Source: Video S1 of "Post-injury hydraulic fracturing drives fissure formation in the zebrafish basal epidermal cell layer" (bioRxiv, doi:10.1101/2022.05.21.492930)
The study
The authors tear the tailfin of living, anaesthetised zebrafish larvae, 3 days post-fertilization, with a glass needle and film the epidermis, which has a superficial and a basal cell layer. They test how the external medium's osmolarity and myosin II activity affect the tissue's response.

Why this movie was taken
It is the overview of the response to laceration, with no drug or osmotic treatment mentioned in its caption. Basal epidermal cells express cytoplasmic mCherry (TgBAC(ΔNp63:Gal4); Tg(UAS:mCherry)), a volume marker that fills the cells; superficial cells are not labelled. Single greyscale panel: a surface projection of spinning-disk confocal stacks, using signal from one side of the larva. The laceration method makes two full-thickness cuts just posterior to the notochord. One frame every 30 s; the printed clock is in minutes post-wound (mpw), from -1.0 (before wounding) to 42.5. Scale bar 20 µm. Anterior and posterior are not labelled.

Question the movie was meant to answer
How do the basal cells and the layer they form change after laceration, when, and where relative to the wound?

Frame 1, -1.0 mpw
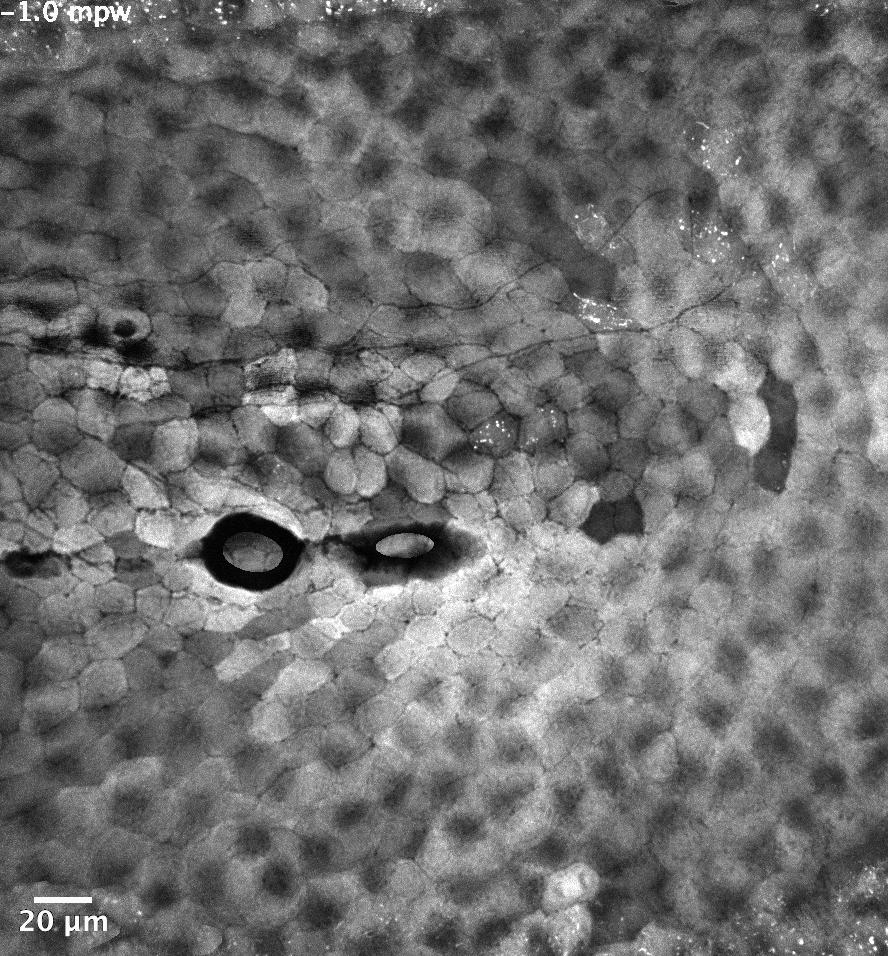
The larval skin is a two-layered sheet. Unlabelled superficial cells seal the surface, and beneath them basal cells rest on the basement membrane. From other work, tight junctions in the superficial layer keep dilute fresh water from the saltier interstitial fluid, so a tear breaches an osmotic barrier as well as a mechanical one. In zebrafish skin, that osmotic change is a known wound cue that prompts basal cells to crawl, while superficial cells mainly respond by contraction. The experiment asks how far, how fast and in what form the basal response spreads, and how osmolarity and myosin II shape it.

One minute before wounding, the basal layer is intact and at rest: cytoplasmic mCherry fills closely fitted, rounded-to-polygonal cells, with no gap, common elongation or obvious leading protrusions. Cells are small and crisply bordered along the midline, but broader, with dim centres, over the fin fold. Brightness varies between neighbours, probably from mosaic UAS expression, so it cannot be read as cell volume. The two unlabelled rings on the midline are probably lateral-line neuromasts, and the thin dark branching lines probably sensory axons pressed against basal cells. The midline structures suggest the trunk lies to the left, so the cuts should fall toward the right.

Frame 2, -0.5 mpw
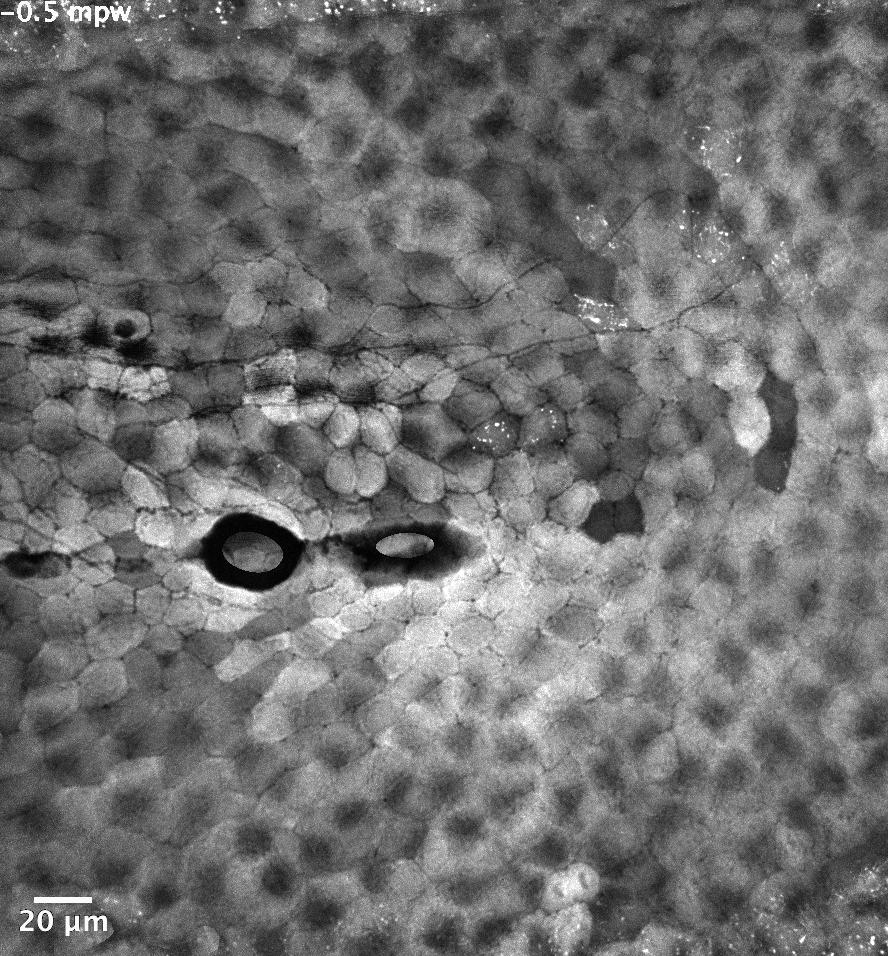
The basal layer is still at rest half a minute before wounding. The same cells keep the same neighbours, outlines and positions, including the unusually dim and bright cells that serve as natural landmarks near the midline. No gap opens, and no cell elongates or extends a resolvable protrusion. The probable sensory axons and neuromasts also hold their places, so the skin is neither sliding nor being stretched noticeably.

This stillness fits basal cells anchored to the basement membrane and to one another, with the superficial barrier presumably intact and no wound cue acting. Small cytoskeletal movements could still occur below this resolution, and 30 s is too short to exclude slow drift. It does give a baseline: coordinated displacement or shape change over a similar interval after the cut would stand out as a response to injury rather than ordinary tissue motion.

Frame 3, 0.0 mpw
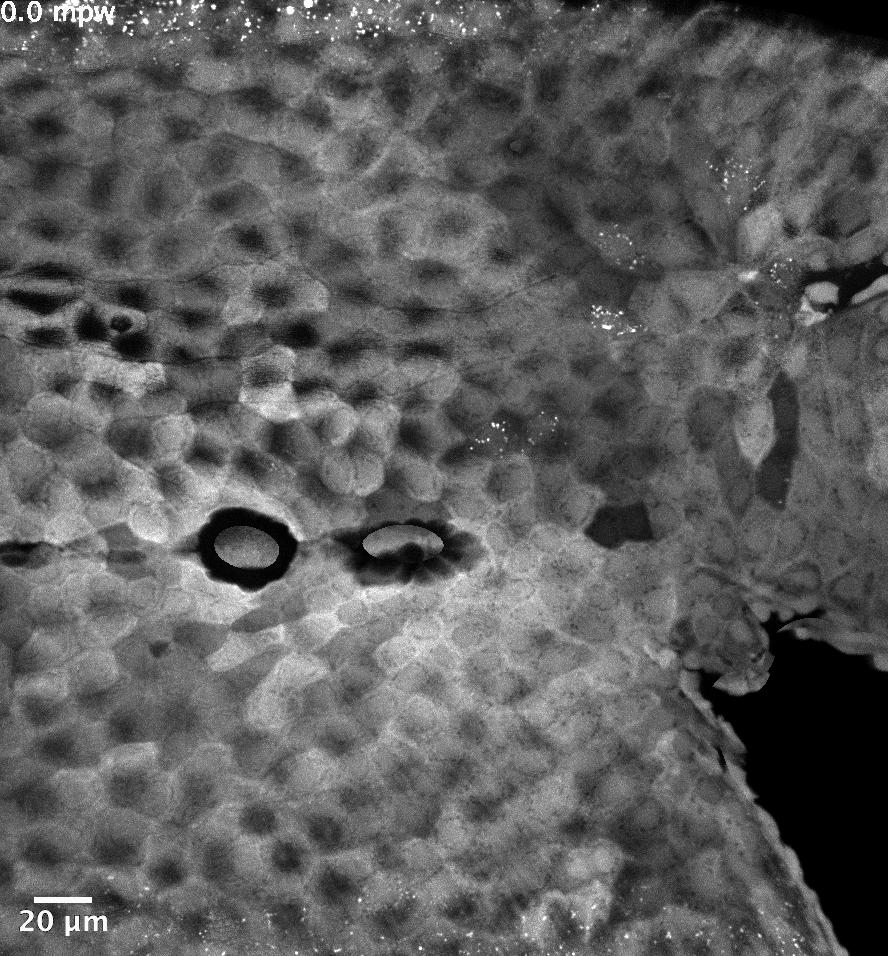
The needle has torn the fin's skin, removing part of the basal sheet and opening the osmotic and mechanical breach. Posterior to the midline neuromasts there is now a large, ragged gap with a crumpled clump of cells at its apex. A narrower slit has opened on the other side of the midline, leaving a tongue of tissue between them, as expected from two cuts.

Near the cuts, cells are already distorted: the bright landmark cell between them has gone from rounded to a tapered spindle, and cells beside the slit look drawn toward its tip. Both fin folds have also jumped roughly 8-11 µm posteriorly and toward the midline, while landmarks along the midline shifted only about 1-4 µm. A jump spanning the needle's pull is probably mostly passive dragging and buckling of the thin folds, although early active movement cannot be excluded. The posterior axon traces and many dim cell centres have faded, but wounding may have shifted the projected surface, so neither proves axon damage or swelling.

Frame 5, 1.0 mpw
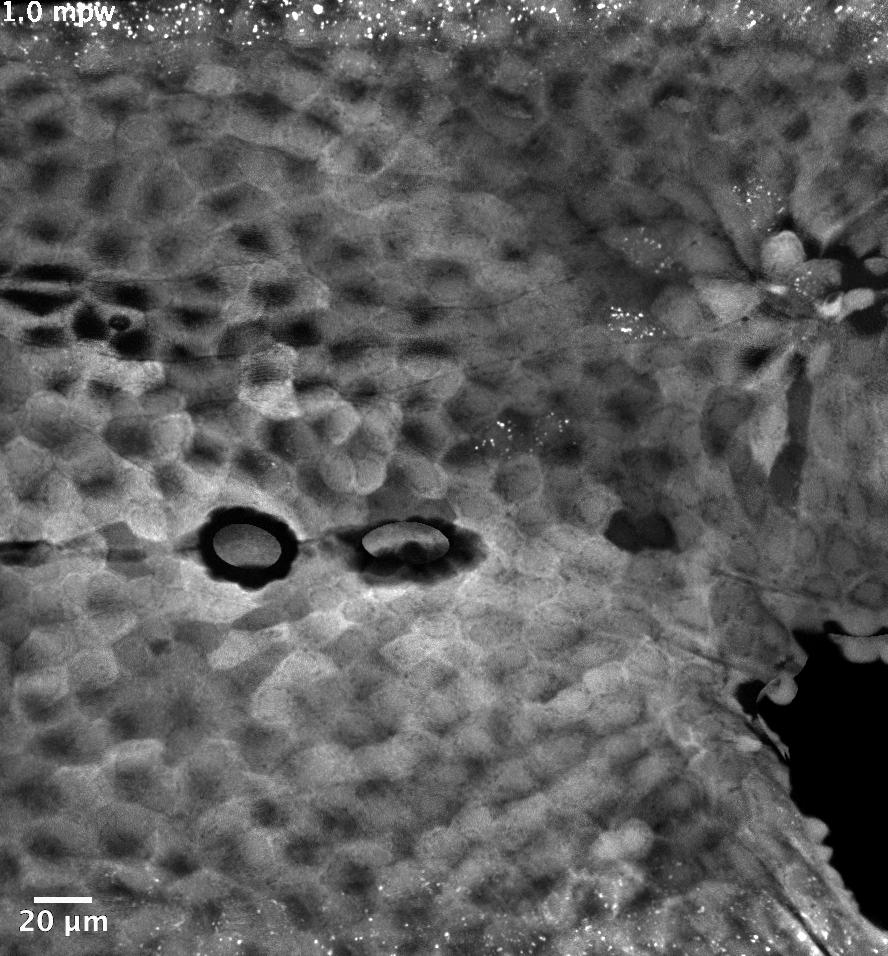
The basal layer has begun moving as a sheet toward the cuts. The dim landmark cell posterior to the neuromasts travels roughly 7 µm in the minute, split about evenly between the two half-minutes, and tissue near the large gap's edge moves farther, roughly 12-14 µm. The second neuromast barely shifts and the first holds still, so movement is strongest near the wound and fades anteriorly.

That gradient must stretch the tissue between. Accordingly, cells behind the large gap are elongated and line up in rows that point toward its edge, while cells around the slit taper toward its tip like petals. Neighbours mostly stay together, which suggests intact junctions.

Simple elastic recoil of a torn sheet should pull its edge away from the wound, so movement toward it suggests active work: basal cells crawling on their basement membrane, pulling by superficial contraction, or both. No lamellipodia are resolved to separate them, and slow settling after the needle's drag could add to it. Fine creases at the large gap's apex suggest local buckling. The large gap's margin has advanced, but the slit's opening looks wider, so movement is not yet uniform closure.

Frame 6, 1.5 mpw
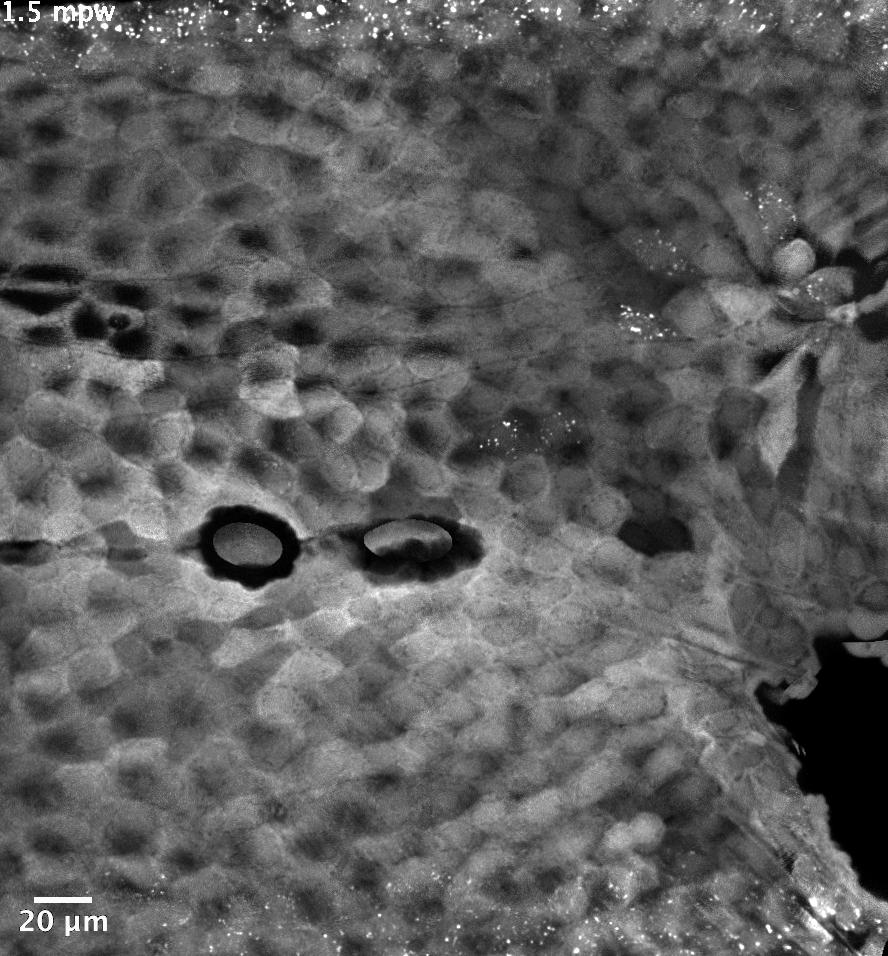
The basal sheet keeps streaming toward the cuts without slowing near the midline. The dim landmark cell behind the neuromasts advances another 4-5 µm in 30 s, slightly more than in each previous half-minute, and cells behind the large gap about 7 µm. Farther anterior, a puncta-bearing cell shifts only about 2 µm, and the neuromasts barely move. Passive settling after the needle's pull should decay, so this steady pace favours sustained work, probably basal crawling with some superficial pull. In other lacerated larvae, basal cells near the wound extend actin-rich lamellipodia within minutes (PMC7721437).

Around the slit, cells on both flanks slide posteriorly together, the spindle cell and the speckled cells by about 3-4 µm each, carrying the slit's tip with them. The slit itself does not clearly narrow. Behind the large gap, cells stay in aligned, elongated rows as they advance, still stretched along their path. Tissue at that gap's margin moves forward by several micrometres while its apex flap crumples and folds, probably because incoming tissue is compressed there. Sharper cell outlines nearby may only reflect changed surface height.

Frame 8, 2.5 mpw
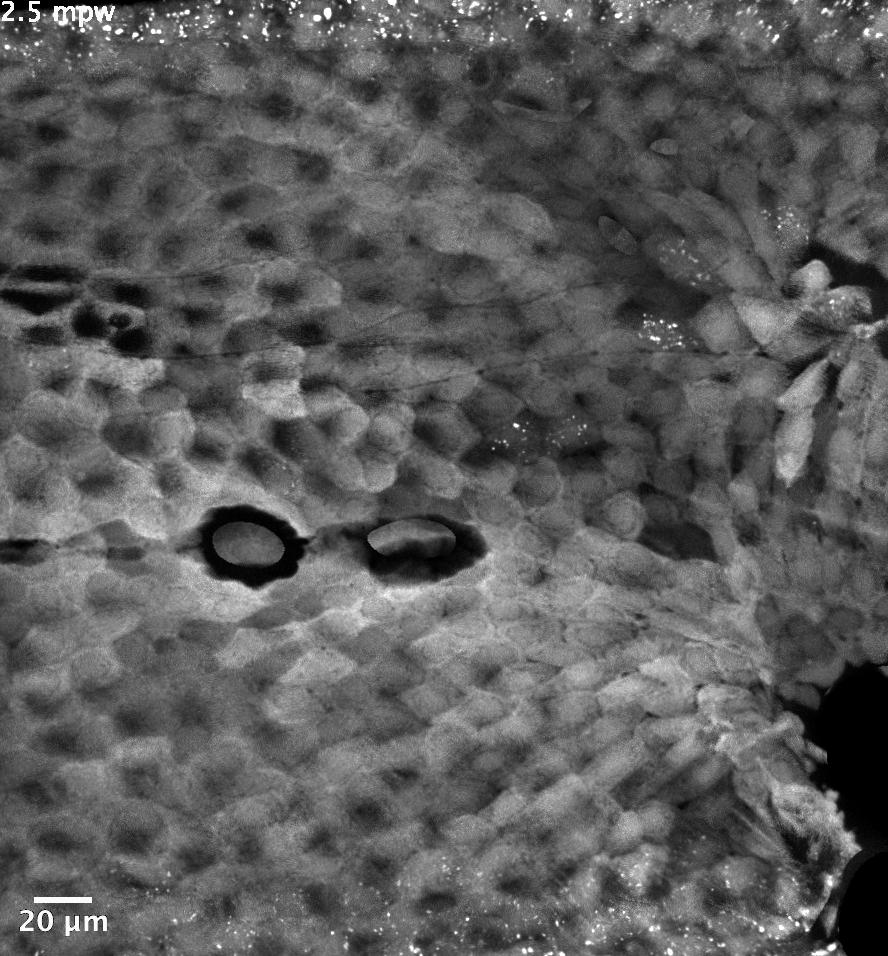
The basal sheet keeps flowing into the wound, but no longer at the same pace everywhere. Near the midline, the dim landmark cell covers another 8 µm in the minute, split evenly between half-minutes. Cells behind the large gap are still faster, about 9-11 µm, but have slowed from about 13, and the outer fin fold on that side has dropped to roughly half its earlier speed. The steady midline pace still favours continuing active force, most likely basal crawling, though no lamellipodia are resolved to show it; the early slowing of the outer fold may mean its movement was more passive.

The puncta-bearing cell moves about 4 µm, the second neuromast about 2 µm and the first almost none. Cells below the neuromasts become more tapered along the path, as expected if tissue ahead outpaces tissue behind.

Behind the large gap, cells form long rows with dark seams between them; the seams could be narrow spaces or overlaps. Folded tissue at the margin bunches into a bright clump as the gap's apex recedes, so incoming cells are probably compressing it. The spindle cell also moves posteriorly by about 7 µm.

A probable axon trace is visible again almost to the slit, so its earlier fading was at least partly a surface-projection effect.

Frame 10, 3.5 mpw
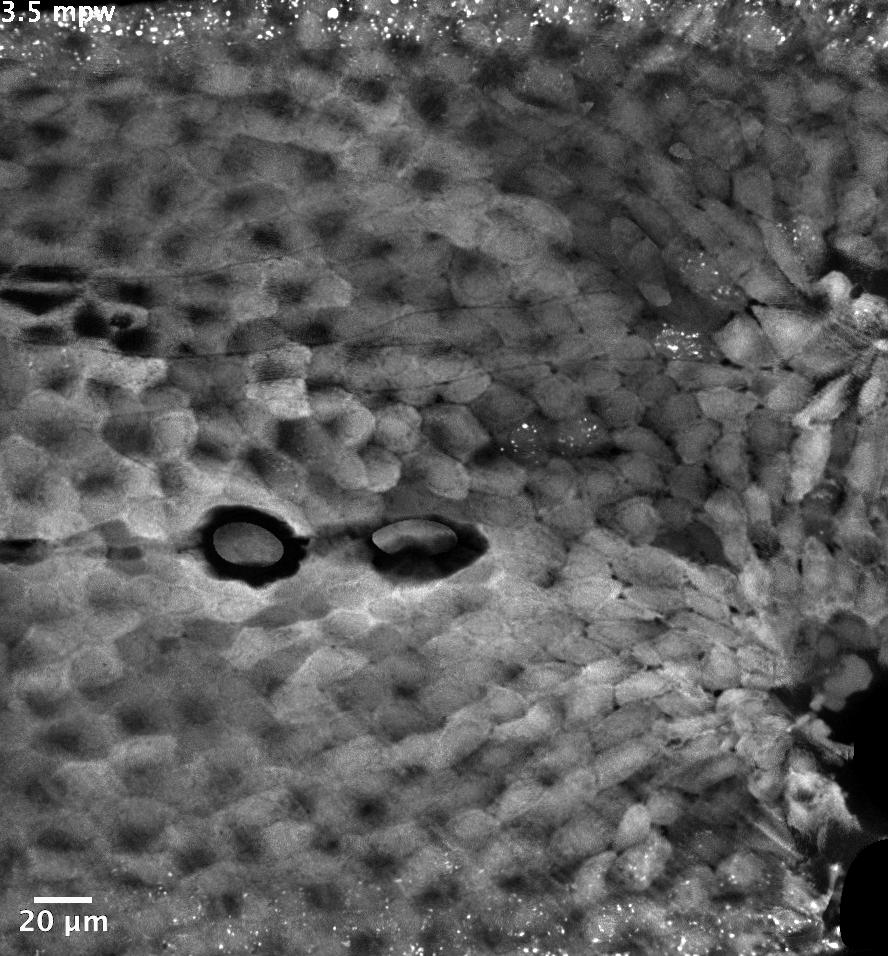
Basal cells are starting to separate along their borders while the sheet still flows toward the wound. A few dark pits appear between cells by 3.0 mpw. By 3.5 mpw many lie at shared edges and corners, both in the rows behind the large gap and in the tongue between the cuts, tens of micrometres from the margin. This spread favours real spaces over overlaps for the earlier seams, although a shifted surface projection could sharpen borders too. No comparable gaps show around the first neuromast.

The spaces could come from fluid pushing between cells, stretch on their junctions, or cell rounding; mCherry alone cannot separate these. Most cells still keep their neighbours, so adhesion is only locally lost.

Migration is graded and now slowing near the midline too: the dim landmark cell advances about 5-6 µm in the minute, down from about 8, whereas cells nearer the slit still cover 7-8 µm and carry its tip posteriorly. The large gap's open area in view keeps shrinking as its margin advances. Rounded cells now protrude into the gap, probably damaged or poorly attached.

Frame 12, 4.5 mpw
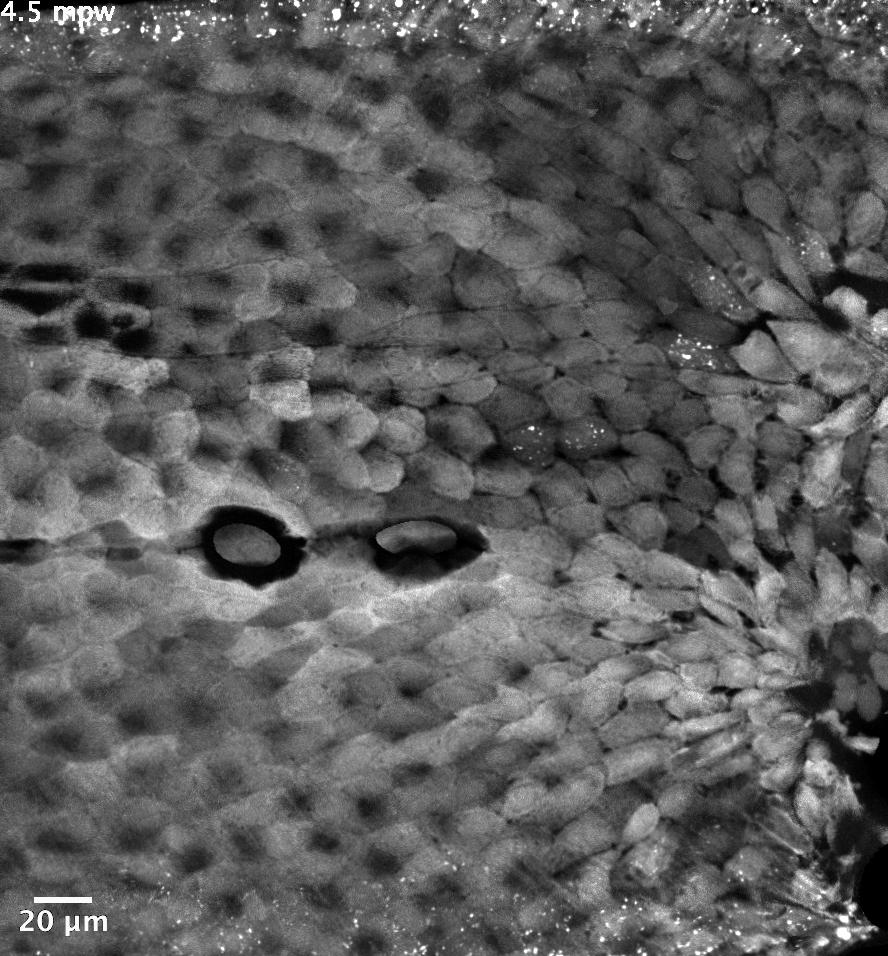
The basal layer is loosening further while its advance slows. The dark spaces first seen by 3.5 mpw are now wider and more numerous, outlining many cells in the tongue and several in the rows behind the large gap. They reach forward to the puncta-bearing cells and just past them, but not to the first neuromast. This persistence and spread strengthen the case for real separation, probably from fluid collecting between cells, junctional strain or cells pulling in their edges.

The dim landmark cell covers about 3-4 µm in the minute and the puncta-bearing cells farther anterior about 2-2.5 µm, so the difference in speed between them has shrunk, and with it the rate at which tissue between them is stretched. Cells beside the slit still move faster, about 6 µm. Neighbours travel together despite the spaces, so some adhesion remains.

Basal cells at the large gap's apex form a radial rosette, consistent with convergence on that point, and the gap's visible opening has roughly halved in the minute as its margin moves in. Several rounded, dimmer cells now cluster inside the gap; whether they are alive is unclear.

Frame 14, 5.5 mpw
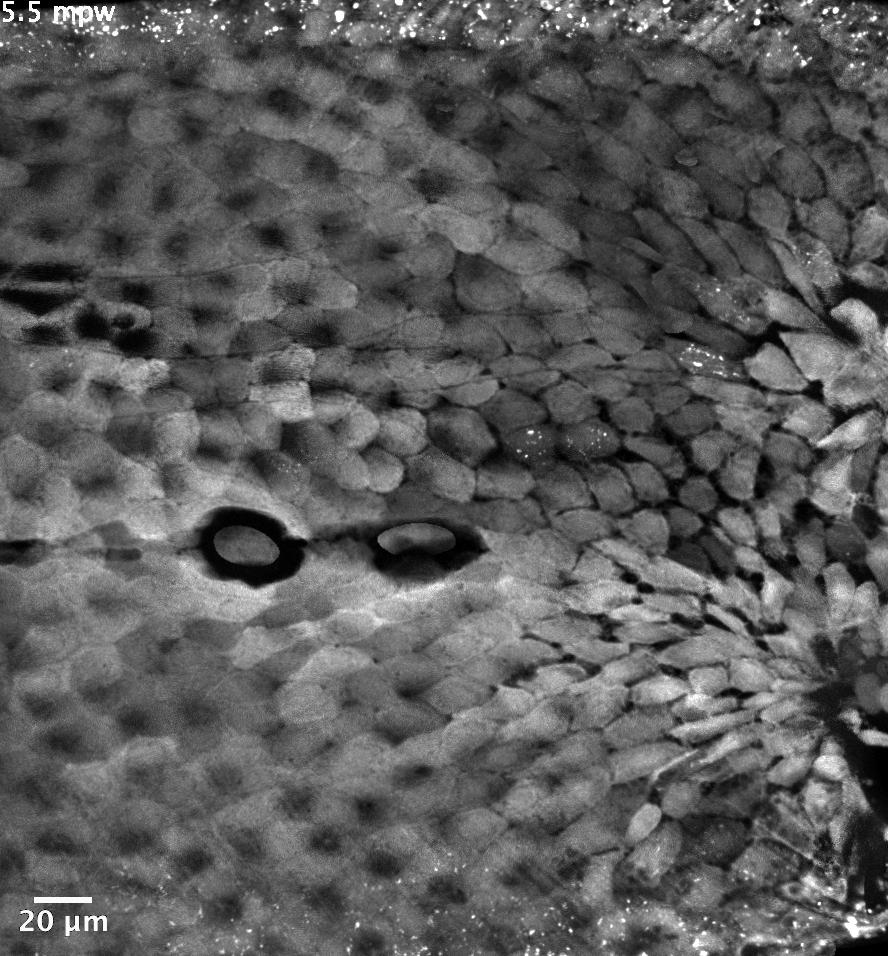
The basal layer behind the wound is now loosening more than it is advancing. The puncta-bearing cells shift only about 1.5 µm in the minute and the dim landmark cell about 2.5 µm, each clearly less than in the minute before. Cells at the rims of both cuts, including the rosette, still cover about 4-6 µm, so the flow is stopping unevenly, from the anterior side toward the wound.

As movement fades, the spaces grow. In the tongue they become broad channels around rounded cells; behind the large gap they run lengthwise between slender, tapered cells that still point toward the wound. Dark seams also now outline cells in the fin fold beyond the slit. Continued widening with little advance argues against ongoing forward stretch as the sole cause. Cell shrinkage, retraction of cell edges or fluid accumulation are all plausible, and this projection cannot measure cell volume. Cells largely keep their relative positions, so some attachments to neighbours or matrix probably persist. Around the first neuromast, the layer remains close-packed.

